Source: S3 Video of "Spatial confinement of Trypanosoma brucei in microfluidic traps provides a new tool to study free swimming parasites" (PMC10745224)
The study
The authors make PDMS chips bonded to glass coverslips, carrying arrays of microscopic traps of different shapes, and test how the flagellated parasite Trypanosoma brucei behaves in them while free to swim, with the aim of live imaging without gluing or embedding the cells.

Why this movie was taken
It is part of a comparison of four trap designs (hydrodynamic, rails, V-shaped with short arms, V-shaped with long arms). This one shows the short-arm V design: arms 54 µm long, opening angle given as 60° or 66°; chip height in this comparison 8 µm. Live cultured procyclic-stage parasites, about 20-25 µm long, were loaded by hand; the line is not stated for this movie, probably the unmodified parental line 2913. Single bright-field view, no fluorescent marker. The large outlined V is the trap structure; parts of neighbouring ones are at the edges. The printed clock runs from 0 to 28 s over 8 frames, about 4 s apart. No scale bar.

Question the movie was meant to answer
How do parasites move and position themselves relative to a short-arm V-shaped trap over about half a minute?

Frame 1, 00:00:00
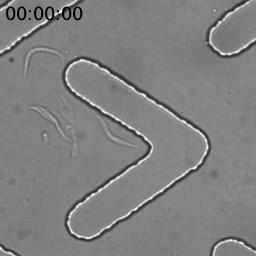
Procyclic *Trypanosoma brucei*, the tsetse-midgut form, is a slender cell stiffened by a microtubule corset beneath its membrane. Its single flagellum emerges near the posterior end and is attached along the body, ending in a short free tip at the anterior. Work elsewhere shows that waves running from tip to base pull the cell flagellum-first, while reversed, base-to-tip beats reorient it. Because the flagellum is attached, each wave also bends the body. At this scale viscosity dominates, so a cell that stops beating stops advancing almost at once. The 8 µm ceiling limits vertical escape but leaves room to beat and roll; the V tests whether walls alone can hold a swimmer that can still turn and leave.

One parasite already lies inside the V, gently bent, with one tapered end close to the inner corner and the other near an arm. A second, sinuous cell lies just outside the mouth, and a third is arched into a hook beside an arm tip. These differing curvatures fit flexible cells caught in different phases of beating or turning, but one frame cannot prove motility or direction. I cannot confidently tell which end is anterior. The faint granular strand at the mouth is probably debris, though an out-of-focus cell is possible.

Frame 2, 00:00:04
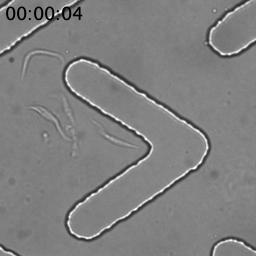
The parasite inside the V changes its bending without travelling. Its end nearest the inner corner stays put, while the half nearer the arm swings a couple of micrometres and loses its sharp bend. This fits flagellar waves flexing the attached body, and the now fainter outer half may be beating or tilting out of focus. Procyclic cells elsewhere commonly swim several micrometres per second, enough to cross a body length in four seconds, so this one is making almost no net progress. The corner may be blocking it, its posterior end may be stuck to the surface, or its beats may be cancelling out. The mobile outer end could be the anterior, but that is a guess.

The hooked cell shifts slightly and keeps its arch, while the sinuous cell barely changes, so low displacement is not unique to the trap. The upper part of the strand at the mouth has changed position and become a sharper, slender body, making a parasite touching debris more likely than debris alone.

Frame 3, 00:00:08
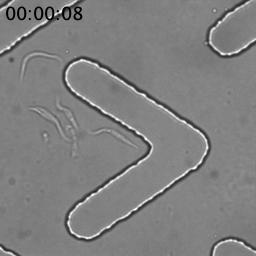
The parasite inside the V bends strongly but goes nowhere. Its outer half has swept about 5 µm away from the arm into an S-shaped bend, as expected when a flagellar wave deforms the attached body, while its inner end stays within about a micrometre of its place near the corner. Procyclic flagella elsewhere beat at about 10 Hz (PMC9536576), so some forty beats could pass between frames and this change cannot be read as one wave. The outer end is the thinner and more mobile, so it is probably the anterior with the flagellar tip, pointing toward the open mouth. If so, blocking by the corner becomes a weaker explanation: posterior adhesion or beats that cancel out would better account for the cell not leaving.

At the mouth, a slender cell now bends into its own S with a kinked, thin tip, and its lower end has separated from the granular strand, which has not moved. This strongly supports a live parasite beside inert debris. The hooked cell partly uncurls near the arm tip, and its crest has moved about 1 µm toward the mouth side of the arm for the second interval running, so it may be creeping as well as bending. The sinuous cell hardly changes. Cells that stay in place therefore occur outside the trap too, so this is not yet evidence of confinement.

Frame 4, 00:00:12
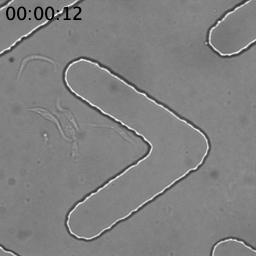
The parasite inside the V swings its thicker inner half against the arm, and its S-shaped outer half straightens into a long, thin extension toward the mouth. The outer tip moves about 4 µm, mostly through this swing and unbending. The inner end also appears 1-2 µm farther from the corner, which, if real, weakens firm posterior adhesion and suits slow flagellum-first creeping or a loose tether. All the cells are fainter and the wall outlines have changed, so a focus shift makes both ends hard to place and the fading cannot be read as this cell diving.

The hooked cell bends its end beside the arm tip downward again, reversing its partial uncurling, while its crest moves on by about 1 µm in the direction it has taken since the start, roughly 2.5 µm in all. It is therefore creeping slowly toward the mouth side, far below the 4-5 µm per second net speed reported for free procyclic cells (PMC9536576). The sinuous cell's thin outer end shows 1-2 µm farther out while its other end stays put, which could be bending or the change of focus, and the mouth cell barely moves. Walls cannot explain this poor progress in the cells outside; surface contact or inefficient beating probably contributes.

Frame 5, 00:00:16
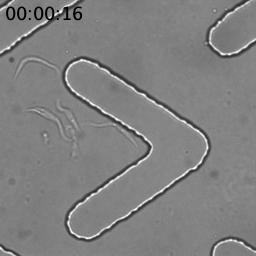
The parasite inside the V still bends in place, without progress toward the open mouth. Its inner half now lies along the arm, and its thin, probably anterior half leaves the wall and carries a shallow S-shaped wave where it was nearly straight, as expected if the flagellum keeps bending the attached body, yet the outer tip stays about where it was. With focus recovered, the inner end lies 1-2 µm nearer the corner, so the outward shift noted at 12 s was either a focus effect or a brief excursion, and it no longer supports slow flagellum-first creeping. A loose posterior tether or back-and-forth beating that cancels out fits better; four-second sampling misses individual beats and cannot separate them.

The hooked cell opens its arch, its ends spreading by roughly 2-3 µm in total and one reaching close to the arm tip. Its crest advances again, by about half a micrometre, so opening is added to the same slow creep toward the mouth side. The debris nearby stays fixed and the other cells do not share this drift, which makes bulk flow an unlikely cause and the cell's own weak propulsion a better one. The sinuous and mouth cells barely move, so poor displacement remains common to cells outside the trap, and confinement by the V is still unproven.

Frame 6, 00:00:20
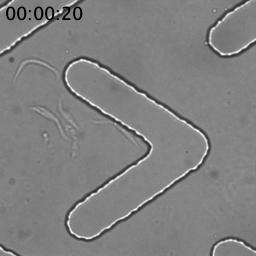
Three parasites go on reshaping in place while the hooked cell keeps creeping. In the V, the thin, probably anterior half loses most of its shallow S-wave and lies flatter. Its visible tip draws back about 1 µm while the inner end stays within a micrometre of its place near the corner. The tip has also become fainter, so part of that retreat may be tilt out of focus.

The hooked cell turns its end beside the arm tip downward again, and its crest moves on by nearly 1 µm. Since the start the crest has shifted about 4 µm toward the mouth side and the arm-side end about 5 µm down past the rounded tip, with the free rear end swinging outward. Steps in one direction over five intervals point to weak net propulsion rather than beats that fully cancel.

The mouth cell straightens its kinked thin tip, and the sinuous cell unbends its curved lower end as its outer end pulls back 1-1.5 µm. That retreat undoes the extension seen at 12 s, which was therefore not progress. Surface contact or cancelling beats could hold these cells and the one inside; the V's contribution remains untested, because no cell has yet swum against its walls and been turned back.

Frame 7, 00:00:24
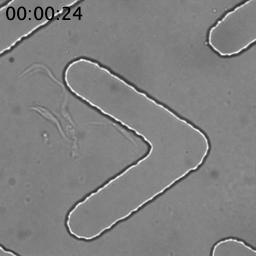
The hooked parasite speeds up its creep toward the mouth side and reaches the wall. Its arch flattens into an S as both the crest and the trailing end shift about 2-3 µm toward the trap, and its middle moves about 3 µm, against less than 1 µm in most earlier intervals. Its leading end now runs against the rounded arm tip, probably pulled there by tip-to-base flagellar waves, which would make that end anterior. Whether the wall deflects or guides it needs the next frame.

Just past the arm tip its thin end seems to meet that of the mouth cell. I cannot tell where one cell stops, so either could have extended. The mouth cell's lower end has drawn back 1-2 µm, so it has probably shifted too.

Inside the V, the parasite shows a faint outer end 3-4 µm farther toward the mouth, but its clearer part keeps nearly the same place and bend. The stiff body cannot lengthen by that much, and focus has shifted again, so a thin tip coming into view is likelier than a forward reach. Its inner end is within about a micrometre of its earlier place, so a loose tether or back-and-forth beating still fits, and escape is not shown. The sinuous cell hardly moves.

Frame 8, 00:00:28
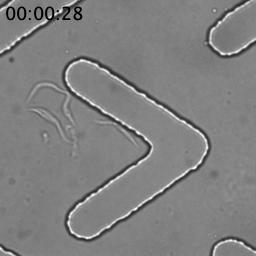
The hooked parasite makes the largest move of the movie, swinging its body toward the mouth side of the arm. Its free rear end travels about 9 µm and its crest about 7 µm, while its presumed anterior part slips only about 2 µm along the wall just inside the arm tip. This looks more like pivoting about a contact than straight swimming: the flagellum probably keeps bending the body while the wall, or the mouth cell it meets at a sharp angle, impedes its front. The length I can assign to it is several micrometres shorter than at the start, so its front probably overlaps the mouth cell or tilts out of view. Where one cell ends and the other begins remains uncertain.

Inside the V, the parasite keeps its posture, inner half along the arm and outer half angled toward the mouth. The faint tip seen at 24 s is gone as focus returns, and its clear outer end lies about 2 µm farther back. Most of the apparent reach and retreat is therefore probably the thin tip entering and leaving focus. The inner end stays within about a micrometre of its place, so a posterior tether, contact with the wall or beats that cancel all remain possible. The sinuous cell barely moves.

After 28 s the cell inside remains there, but it never swam freely against the walls, so confinement by the V is still unproven.

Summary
Procyclic trypanosomes swim by sending waves along a flagellum attached to the flexible, microtubule-stiffened body, so beating that fails to propel them still shows as bending. In this movie three of the four cells bend without travelling and one creeps.

The parasite inside the V keeps its inner end within 1-2 µm of one place near the corner throughout. Its thin, probably anterior half sweeps into an S at 8 s. From about 12-16 s its inner half lies along one arm and its outer half angles toward the mouth. Its tip seems to reach farthest at 12 and 24 s, but those are the two frames with the clearest focus shift, so little of that need be movement. The sinuous cell outside flexes slightly but stays beside the debris, and the mouth cell reshapes and shifts a few micrometres late on.

The hooked cell is the exception. From 0 to 20 s its crest and arm-side end creep 4-5 µm toward the mouth side, in small steps of one direction. It moves about 3 µm by 24 s and 5-6 µm more by 28 s, as its leading end passes the arm tip.

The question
The movie answers this partly. One parasite occupies the V from 0 to 28 s, its probable posterior near the corner and probable anterior toward the mouth, finally with only its inner half along an arm (16, 20 and 28 s). Two others stay near the mouth, and the hooked cell moves around an arm tip to the mouth side (20-28 s).

It does not show that the V confines swimmers. No parasite is seen entering from free swimming, being turned back or escaping. The cells outside travel little too, although in the same study's rail-trap movie parasites appear in and vanish from the field within a second or two. Only four cells are followed here, for half a minute. Procyclic flagella elsewhere beat at about 10 Hz (PMC9536576), so frames four seconds apart skip some forty beats.

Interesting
1. The parasite in the V pivots about a nearly fixed inner end while its outer half stays mobile (4, 8 and 16 s). It could be tethered posteriorly, or its forward and reverse beats could cancel. The stable end is fairly certain, the cause is not. High-speed imaging of wave direction with a flagellar marker, on coated and uncoated glass, would separate these.

2. The hooked cell's leading end stays close to the rounded arm tip as it passes around it (20-28 s). This could be wall-guided swimming, but contact with the mouth cell might contribute. Flow is less likely, since the other cells do not share the drift. Confidence is low to moderate. Tracking many cells and passive beads around tips of different curvature would test it.

3. The sinuous cell keeps one end beside the granular debris throughout, and the mouth cell lies next to it for much of the movie. The debris could be sticky and hold cells, or they may have settled there by chance. Confidence is low. Filtered medium, or gentle flow to test for attachment, would help.

